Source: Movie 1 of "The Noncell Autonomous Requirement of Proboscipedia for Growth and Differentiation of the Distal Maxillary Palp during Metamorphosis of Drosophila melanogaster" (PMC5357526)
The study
The authors examine how the HOX protein Proboscipedia (PB) acts in development of the adult Drosophila melanogaster mouthparts, the maxillary palpus and proboscis, during metamorphosis. They use mutants, genetic mosaics, RNAi and live imaging.

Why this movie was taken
It is part of the basic description of mouthpart development. A pb-GAL4 driver, used to mark the developing mouthparts, drives a fluorescent reporter (GFP or YFP; the text does not say clearly which for this movie). The driver is known to be active also in places outside the mouthparts. Brightness reports reporter level, shown in greyscale. One intact animal, mounted in halocarbon oil, is shown in a single panel, anterior at the top; after head eversion the dorsal side of the head is at the top. It was apparently filmed by fluorescence microscopy with a digital camera, about one image per 2.5 min. The printed clock (h:min:s) counts before (BHE) and after (AHE) head eversion, the boundary between prepupal and pupal stages; it runs from 12:20:02 BHE to 36:03:38 AHE. No scale is given.

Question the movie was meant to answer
Where and when is the pb-GAL4 reporter visible during metamorphosis, and how do the marked tissues change in shape and position?

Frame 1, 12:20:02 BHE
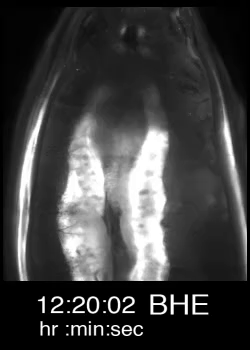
The animal is at about puparium formation: in flies generally, head eversion follows roughly 12 hours later, so nearly the whole prepupal stage lies ahead. The adult mouthparts will come from small imaginal discs set aside in the larva. The labial discs form the proboscis, while the maxillary palps arise from part of the eye-antennal discs. Ecdysone pulses make these discs evert and fuse as larval tissues are destroyed, and PB gives the mouthpart segments their identity. The pb-GAL4 reporter should let us follow where these cells go and when they are marked.

At this moment the strongest reporter is not in the mouthparts. Two long, lobed organs running backward on either side of the midline are almost certainly the larval salivary glands, a common site of GAL4 activity unrelated to the adult pattern. Their large secretory cells are intensely labelled, with dark patches that may be nuclei or secretion, and they taper into dim anterior ends, probably toward the ducts. Far forward, a small pair of weak signals flanks a dark midline structure, probably the larval mouth skeleton; these are the best candidates for labial disc tissue, still tiny and internal. The bright side edges are probably autofluorescent puparial cuticle, not driver activity.

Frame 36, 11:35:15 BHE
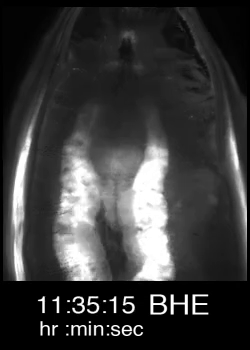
The prepupa is still resettling its larval organs and has not visibly begun to build adult mouthparts. The salivary glands remain intact and intensely labelled, so they show no sign of the breakdown that ecdysone triggers in other work only around or after head eversion. They bend and shift within the body cavity, one gland swinging inward and back, probably pushed by muscle contraction and hemolymph flow. Their front ends and the dim tissue between them also slip slightly backward. That tissue now shows a midline cleft and may be the central nervous system, though some of its glow could be scattered gland light.

At the front, the small paired signals draw together over the narrowing mouth skeleton, while a fainter pair lies farther behind. They shift gradually, without clear growth or brightening, which suggests the skeleton is retracting or tilting and carrying nearby tissue with it. Disc identity remains tentative, and nothing yet looks like eversion.

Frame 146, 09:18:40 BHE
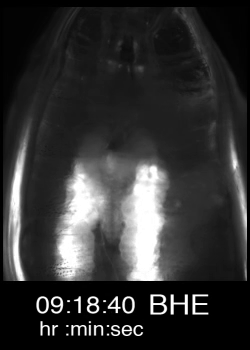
The prepupa is drawing its internal organs backward while the larval mouth skeleton stays almost in place. The front ends of both salivary glands recede slowly over about two hours, and the dim tissue between them moves with them. This looks like shared displacement, probably from body-wall contraction and hemolymph redistribution, rather than gland breakdown. The glands remain continuous and intensely labelled; the paler scalloped border along one is probably attached fat body or out-of-focus gland cells.

The central tissue now tapers to a rear tip with a fine thread trailing behind it, which strengthens its reading as ventral nerve cord with a nerve or trachea. Two faint lobes meeting at a midline notch ahead of the glands could be brain hemispheres or blurred gland necks.

Beside and just behind the mouth skeleton, the weak signals resolve into discrete paired spots, the rear pair slightly brighter. Labial disc cells may be raising the reporter or coming into focus, but no eversion is visible.

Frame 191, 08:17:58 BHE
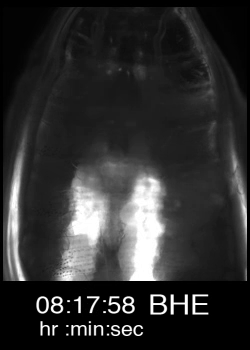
The prepupa keeps shifting its internal organs backward, slowly and steadily, with no sudden contraction. Both salivary glands and the presumed nerve cord retreat together while the cuticle at the sides holds still, which again favours shared displacement over gland breakdown. One gland now splits into a dim front end, an intense middle and a paler rear part. Because the gland stays continuous, this probably reflects folding, depth or overlying fat body rather than local loss of reporter. The rows of fine dark dots over its rear stay put as the gland moves beneath them, so they are probably cuticular spines, not gland nuclei or secretion.

Near the head, the dark mouth skeleton loses its sharp outline from about 08:40 BHE, and wavy tubes, probably tracheae, become clearer on either side. The skeleton may be tilting or sinking out of focus as the front tissues loosen. The candidate labial spots persist; one becomes broader and more diffuse, which could be disc tissue shifting depth, but eversion is still not evident.

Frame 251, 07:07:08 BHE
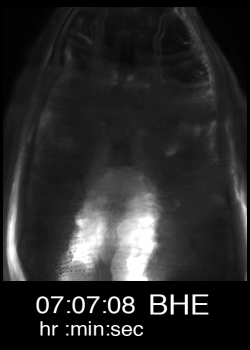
The prepupa continues drawing its organs backward, and the first change at the flanks now appears. Between about 07:27 and 07:07 BHE, an oblique labelled patch emerges inside one side wall, behind the head region, and extends inward and back; the opposite flank shows only a faint haze. This could be a thoracic disc or larval epidermis pulling away from the puparial cuticle, since disc eversion and such separation are known near this stage. Displaced fat body is also possible, so it is not yet evidence of mouthpart labelling.

Both glands retreat together, and their front ends dim while staying continuous with intense bodies. They are probably sinking deeper, not breaking down. A rounded dome between them fits the front of the central nervous system, with faint paired streaks ahead that could be eye-antennal discs or gland necks.

The foremost candidate labial spots fade by 07:42, while the rear spots slip slightly backward and become unevenly spaced. Connected tissue is probably shifting or changing depth; eversion is still not evident.

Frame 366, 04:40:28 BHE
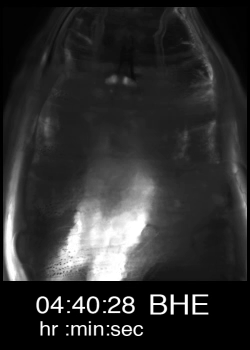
The labial disc cells have probably come into view as a marked pair, while the wings appear to be everting. From about 06:40 BHE, the weak, uneven spots behind the mouth skeleton brighten and enlarge, then level into two compact patches lying close beside the midline but still separate. Rising reporter and tissue moving nearer the surface would both fit; in other work, labial discs evert and fuse during the prepupal stage. The mouth skeleton's prongs sharpen again, so a depth change contributes.

On both flanks, rounded, blade-like outlines lengthen backward, one leading the other, then fade by about 05:05 BHE. This bilateral, directed extension favours wing discs over the displaced fat body I considered earlier: other prepupae of this study show wing outlines on both flanks around this stage, with the legs lying between them. The label may be off-target driver activity or autofluorescence.

The salivary glands stop their steady retreat and crowd together as one leans across the midline. They remain intensely labelled, with no visible breakdown, so shifting neighbours or internal pressure are probably moving them.

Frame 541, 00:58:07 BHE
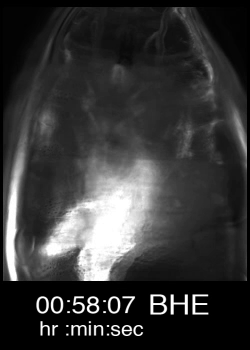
The labial discs have probably begun to evert and join at the midline. The marked pair stays behind the mouth skeleton for about three hours while its gap narrows; then, between 01:33 and 00:58 BHE, it becomes one dimmer, inverted-U-shaped structure slightly farther forward. Fusion would fit, but the skeleton foreshortens at the same time, so tilting or sinking could make two lobes merely appear joined. Dimming therefore need not mean less pb-GAL4 activity.

Behind it, faint paired oblique streaks emerge gradually and are clear by about 02:13. They could be eye-antennal disc tissue, but scattered gland light remains possible, and no maxillary palp can be identified.

The salivary glands first crowd into one mass; late in the interval, one loop swings outward and the label extends forward. They remain intense, so this looks like displacement, probably by muscle contractions preparing for head eversion, not breakdown. The flank patches barely move, as expected if the wings have already everted; they probably mark the wing base or the body wall beside it.

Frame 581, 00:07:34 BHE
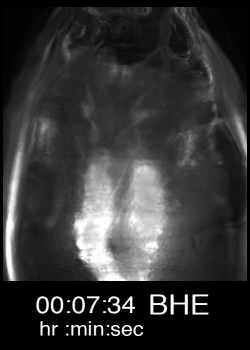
The prepupa appears to have entered the muscular phase that leads into head eversion. Until about 00:17 BHE its front end is nearly still and only the salivary gland mass shifts; then, within ten minutes, everything rearranges. This abruptness fits strong body-wall contraction driving hemolymph, not growth.

The crowded glands spring apart into two parallel columns flanking a darker midline. Both remain intensely labelled, so the single mass was overlap, and histolysis is still not visible. Their lower peak brightness probably reflects less stacking.

At the front, the mouth skeleton's dark prongs leave their place, and folded cuticle and tracheal tubes crumple around a dark space with a concave rear edge. This space may be fluid or gas between retracting tissue and the puparium. The head has not yet everted. The presumed labial tissue widens into a diffuse patch with small paired spots at that edge, weakening my reading of one fused lobe. Behind it, the oblique streaks sharpen, possibly eye-antennal tissue under tension or nearer focus.

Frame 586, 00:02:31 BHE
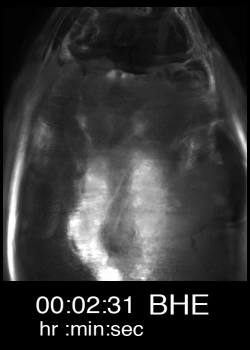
The prepupa is probably clearing room for its head by drawing its body back from the front of the puparium. The tubes and folded cuticle that crossed the anterior space are now mostly cleared or crumpled to its sides, leaving a larger dark chamber with a sharp rear boundary that has moved slightly backward at the midline. In other work, the pupa pulls away from the anterior puparium just before abdominal contractions drive the head out; no head has emerged here yet.

The presumed labial tissue tightens from a diffuse patch into two small, brighter spots right at that boundary. Such a quick change favours compaction or better focus over new reporter synthesis, and the separate spots further weaken my earlier reading of a fused lobe. The oblique streaks behind them shrink to spots, one with a thin strand, and slip slightly backward.

The salivary glands bow apart around a widening dark midline region, possibly gut or fluid. One gland blurs, probably sinking deeper, while both remain continuous. The flank patches hardly move.

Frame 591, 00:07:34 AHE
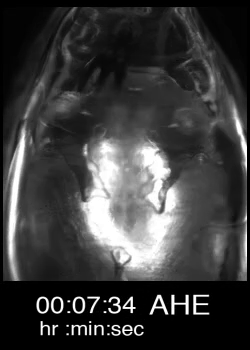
The animal has crossed head eversion and become a pupa: muscular contraction has probably forced hemolymph forward and turned the internal head sac outward. Within about five minutes of the last prepupal view, a broad, dim anterior lobe has formed, with dark clefts at its sides that probably mark the neck. Its front advances only modestly, leaving space ahead. The dark mouth skeleton now lies at that front, probably expelled with the larval cuticle.

The presumed labial spots disappear. We are probably facing the underside of the new head, with its dorsal margin foremost, so the everted mouthparts should now point backward across the front of the salivary glands. Their label is probably lost in gland glare, and loss of view need not mean loss of pb-GAL4 activity. The faint lateral patches on the head, initially uneven, become more level; they could be eye-antennal derivatives or fat body.

The salivary glands shift forward and brighten, too fast for new reporter alone, so they are probably closer to the surface. They still look continuous. Creased dark lines over them lie farther back by 07:34 AHE, perhaps larval tracheal linings being shed.

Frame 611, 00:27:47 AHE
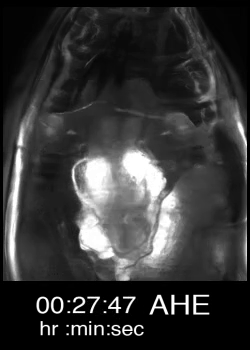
The young pupa is settling after head eversion, probably by completing the separation of its new body from the prepupal cuticle. Dark creased lines travel steadily backward over the salivary glands, and one becomes a continuous strand running from the shoulder toward the rear midline. This directed sliding fits shed cuticle and attached tracheal linings being worked backward, probably by continuing body contractions.

The head widens and flattens. A thin edge extends across its face while the dim dome ahead, probably its dorsal front, retreats; the edge may be a fold of shed or pupal cuticle. The lateral patches become more compact at the ends of this edge, but no separate mouthpart label can be identified.

The glands' front ends draw slightly backward and round up, while their rear connection dims and opens, leaving one gland in separate-looking front and rear masses. A thin rim appears beside the front mass, perhaps the outline of an everted appendage lying over the gland. Folding or overlying appendages could explain the separation; early histolysis is possible but unproven while label remains intense.

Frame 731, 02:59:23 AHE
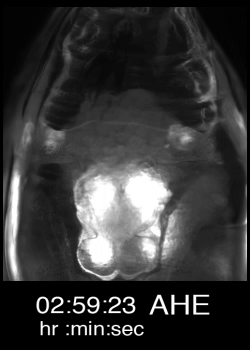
The pupa finishes most of its post-eversion rearrangement by about 00:58 AHE, then nearly stops moving, which fits the end of the strong body contractions. The creased strand shifts from its diagonal course to run almost straight back and then hardly changes, so cuticle shedding there has probably finished or paused.

The head fills with a pebbly texture of rounded bodies. These are probably larval fat body cells, which in other work loosen and are pushed into the head around eversion. The compact patches at the sides of the head brighten gradually, consistent with rising reporter or clearer focus. They could be antennal tissue or spiracles at the shoulders.

The salivary glands shine through a pinched, four-lobed outline with a thin rim. This is probably not the glands' own shape: the front pair of lobes fits the everted mouthparts, and the rear pair, with its midline notch, the bases of the forelegs. Gland glare hides any label in them. From about 02:08, haze spreads around and between the front gland masses. In other work, gland histolysis begins near this age, so early leakage is possible, but overlying fat cells scattering light would look similar, and the glands remain intense.

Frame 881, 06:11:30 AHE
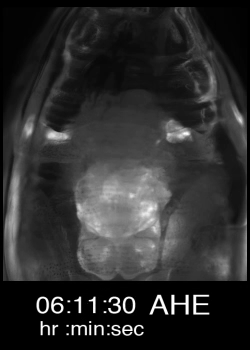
The pupa is now destroying its larval salivary glands. Their intense masses shrink and break up from about 03:35 AHE, fastest between roughly 04:05 and 05:20, leaving patchy remnants in a diffuse glow that fades further by 06:11. In other work, the ecdysone pulse around head eversion triggers gland death, which needs caspases and autophagy (PMC4434819). Dying cells probably release reporter that is diluted and degraded, so the earlier haze may have been early leakage. The side walls also dim, perhaps through less scattered gland light or bleaching, but the patches at the sides of the head stay bright, so general signal loss is not the whole explanation.

As the glare falls, the mouthparts come into view. The scalloped outline survives the glands, confirming that it belongs to body parts lying over them. Its front part resolves into a rounded mass with a curved rear margin, probably the proboscis, and by 06:11 a labelled patch stands out at each side of it, a candidate maxillary palp. Behind that margin lie two dimmer lobes, probably foreleg bases.

The head-side patches become sharper and more compact; marked antennal tissue and spiracles both remain possible.

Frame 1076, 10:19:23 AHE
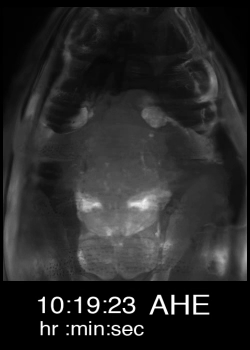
The pupa is probably remodelling its head appendages while clearing the last gland debris. From about 07:30 AHE, and clearly after 08:12, the two head-side patches move forward and toward the midline, becoming rounder and dimmer beside the head's front dome. Thin edges remain stretched back toward the shoulders. This symmetric shift argues against spiracles, which would stay at the shoulders, and favours marked head epidermis. In other work, the epidermis detaches from the pupal cuticle near this age, so antennal tissue is probably withdrawing from an outer cuticle that holds still.

In the mouthparts, diffuse glow fades as two transverse patches sharpen and hold their place on either side of the midline, at the front of the rounded proboscis mass. They are probably the maxillary palps: in other work, pb-GAL4 label in the proboscis territory gives rise to paired palp domains on its dorsal-anterior side from about 9 h after eversion (PMC8580299), and tissue of this shape and place is marked as maxillary in another animal of this study. The rounded mass behind them, still undivided, is then labial tissue. Smaller spots over the foreleg bases appear, move and fade, perhaps drifting debris, fat cells or hemocytes.

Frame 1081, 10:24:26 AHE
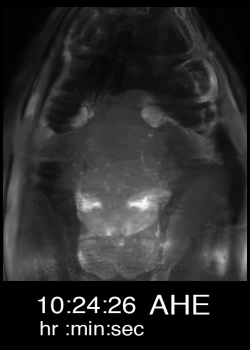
The pupa does not visibly change its architecture over these five minutes. The head patches stay beside the front dome with their edges still stretched back toward the shoulders, and any further shift toward the midline is too small to count. Their earlier forward movement therefore looks like slow tissue remodelling over hours rather than a twitch or a contraction like those at head eversion.

The paired transverse patches, the candidate maxillary palps, also keep their shape and place on the rounded proboscis mass, as expected of label in anchored epithelium. Only small spots in the head and between the proboscis and the foreleg bases shift slightly or change brightness. They are probably loose fat cells, hemocytes or gland debris moving in the hemolymph, although small focus changes could look the same.

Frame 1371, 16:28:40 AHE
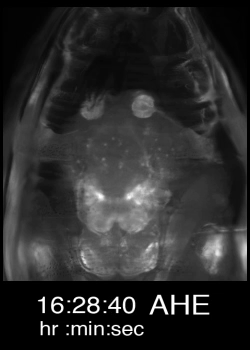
The pupa is sculpting its adult mouthparts in view. Behind the candidate maxillary palps, the broad labelled proboscis mass gains a midline notch from about 11:25 AHE that steadily deepens until two rounded lobes stand apart. This fits labial tissue shaping the paired lobes of the proboscis, probably the future labella. A thin margin becomes visible around the narrowing lobes, as expected if the epithelium is drawing in from its pupal cuticle. The palps turn from transverse to oblique, draw toward the midline and become more textured; in other work, pb-GAL4 label separates in the same way into anterior palps and a ventrally pointing proboscis (PMC8580299).

The foremost pair continues forward and inward, mostly by 12:30, then nearly stops as rounded, folded bodies. Antennae would fit, with reporter outside the mouthparts. Behind the proboscis, label strengthens along the outer sides of the notched rear outline, whose rim barely moves. This is probably foreleg tissue, and it would be another site of driver activity beyond the mouthparts. Scattered head spots sharpen and shift, probably hemocytes or fat cells.

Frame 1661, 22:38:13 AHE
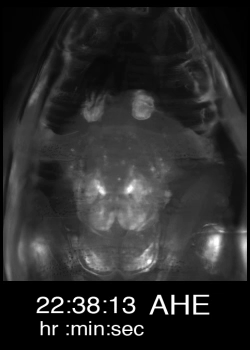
The pupa is probably refining the shape of its mouthparts now, not moving them far. The labial lobes stay in place as their midline cleft narrows and streaks of stronger and weaker label appear inside them, as expected if the proboscis epithelium is folding and thickening. The candidate maxillary palps turn steeper and draw slightly inward. The broader one loses its mottled outer part, so the pair becomes more symmetric, with intense inner tips. Compaction would explain this, though local reporter differences or clearing of overlying labelled cells could contribute.

Behind the proboscis, the labelled tissue of the probable forelegs pulls away from its thin rim, clearly by 19:35 AHE. This supports epidermis separating from a pupal cuticle that holds its shape, so apolysis is under way in the appendages generally and not only in the mouthparts. A faint arc also appears across the head behind the foremost pair, perhaps another retracting margin. That pair lengthens slightly but holds position; antennal identity remains tentative. Scattered spots keep shifting, fitting mobile hemocytes or fat cells.

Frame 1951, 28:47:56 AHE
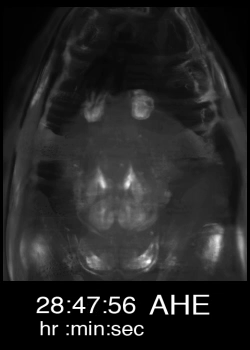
The pupa has largely finished moving its mouthpart tissues and is now probably refining them locally. The intense inner tips of the candidate palps draw out into narrow, forward-pointing spikes, mostly by 25:40 AHE, then hold steady. Their broader outer parts dim into faint spindles lying beside the spikes, so strong label becomes restricted to a sharp core. This may be the palp epithelium compacting or folding, with the spindle as the palp body; an internal structure such as a head apodeme or muscle beneath the palp is also possible.

The two labial lobes behind them keep their place and dim, leaving lengthwise streaks that may mark folds. The rear paired patches, probably in the forelegs, compact within their thin rim, consistent with continued withdrawal from pupal cuticle.

Scattered head spots largely fade, perhaps as labelled debris or blood cells clear. Wider dimming could partly be bleaching, while the foremost pair hardly changes.

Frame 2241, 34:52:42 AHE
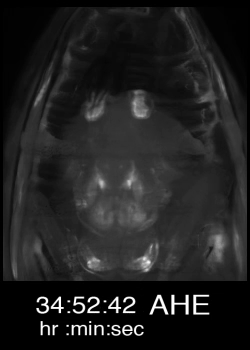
The pupa's mouthparts mostly hold their positions and refine locally, while an abrupt change opens on the flanks. For about four hours little moves there; then, by about 33:10 AHE, a sharp dark slit cuts obliquely beside one labelled flank patch. A smaller slit crosses the opposite patch by about 34:05, and a second joins the first by 34:52. This sequence suggests a space opening between appendage tissue and pupal cuticle, perhaps gas-filled, or a leg or wing shifting. The flank patch's dimming could therefore be masking or displacement rather than reporter loss.

One member of the foremost pair narrows within its rounded outline, probably epithelium withdrawing from cuticle. The rear patches of the probable forelegs likewise stay compact inside their rim, one keeping a thin forward strip. The spikes shorten and dim, while the faint spindles beside them, the likely palp bodies, hold their place. The labial lobes' cleft blurs, which could reflect deeper position, overlying tissue or falling reporter. Small spots gathering beside one palp may be hemocytes or debris; their identity is unproven.

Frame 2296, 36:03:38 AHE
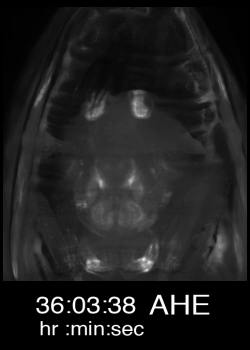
The pupa is probably still rounding its labial lobes into separate halves of the proboscis. Over about 70 minutes the broad, blurred pair condenses gradually into two smaller ovals with labelled margins and dimmer centres, and the cleft between them clears again, so the blurring in my last note was not lasting fusion. One lobe loses its diffuse outer label, clearly by 35:38 AHE. Stronger margins around dimmer interiors fit hollow epithelial sacs, as expected of labella forming at the end of the proboscis, with the candidate palps still ahead of them. Epithelium tightening away from pupal cuticle would explain this, though a small change in depth could contribute.

The rear patches, probably in the forelegs, stay bright and compact while their surrounding rim grows fainter, mostly on one side. On one flank, the dark slit lengthens forward into a jagged gap as the labelled patch narrows, favouring a space spreading along the tissue edge over reporter loss. The foremost pair, the spikes and the spindles beside them scarcely move, so the remodelling remains local.

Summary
Ecdysone-timed destruction of larval organs and reshaping of imaginal tissue, known from other work, fit this sequence. From 12:20 BHE, intensely labelled salivary glands dominate and shift without breaking down. Weak paired spots behind the mouth skeleton, probably labial discs, are compact by 04:40 BHE, while wings appear to evert on the flanks. Apparent joining at 00:58 BHE was not sustained. In the last 15 minutes before eversion, muscle contraction probably opened a space in front, and the head everted by 00:07 AHE. The glands broke up between about 03:35 and 06:11 AHE, uncovering everted mouthparts seen from the ventral side: paired lateral patches, probably maxillary palps, on a rounded proboscis mass. From 07:30 to about 12:30 AHE, a foremost pair, perhaps antennal, moved forward and inward. From 11:25 AHE, a midline cleft separated two labial lobes behind the palps. After 22:38 AHE, tissues mostly held position while label condensed into palp spikes, labial ovals and rear foreleg patches inside a thin rim, probably as epidermis withdrew from pupal cuticle.

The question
The movie answers this largely. Candidate labial label is faint at 12:20 BHE, clear at 04:40 BHE and displaced around eversion. Gland glare then hides the region, so the time of first pupal labelling is unknown. Palp-region label can be made out by 06:11 AHE and is distinct by about 08:00. The palps turn from transverse to oblique to steep and draw inward; the labial mass notches, divides and compacts into two ovals by 36:03 AHE. This order matches pb-GAL4 imaging elsewhere, where palp domains separate from a ventrally pointing proboscis (PMC8580299), but neither tissue can be traced to its disc here. Label also appears in salivary glands, the foremost pair, probable forelegs and flanks. Brightness changes mix reporter level, depth, overlap and possible bleaching.

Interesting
1. The salivary glands lose their intense label within about three hours, beginning about 3.5 hours after eversion. This probably reports programmed gland death; I am fairly confident. Blocking autophagy and caspases in the glands should preserve the label; removing the driver's activity from the glands would show which mouthpart label the glare hides.

2. The foremost pair moves symmetrically for hours, leaving edges stretched toward the shoulders. Antennal epidermis withdrawing from cuticle could explain this, with driver activity outside the mouthparts. In the study's other movies, front head tissue draws inward in both wild-type and pb animals, so the movement probably does not need PB. I am moderately sure about withdrawal, less about antenna. Membrane and antennal markers, with lineage tracing and PB staining, would test both.

3. Label in the palps sharpens into two inner spikes by 25:40 AHE, beside dim spindles, then shortens. This could be folding palp epithelium, muscle or an apodeme; I am unsure which. Confocal sections with muscle, cuticle and nuclear markers would distinguish them, and a nuclear reporter would separate compaction from changing expression.

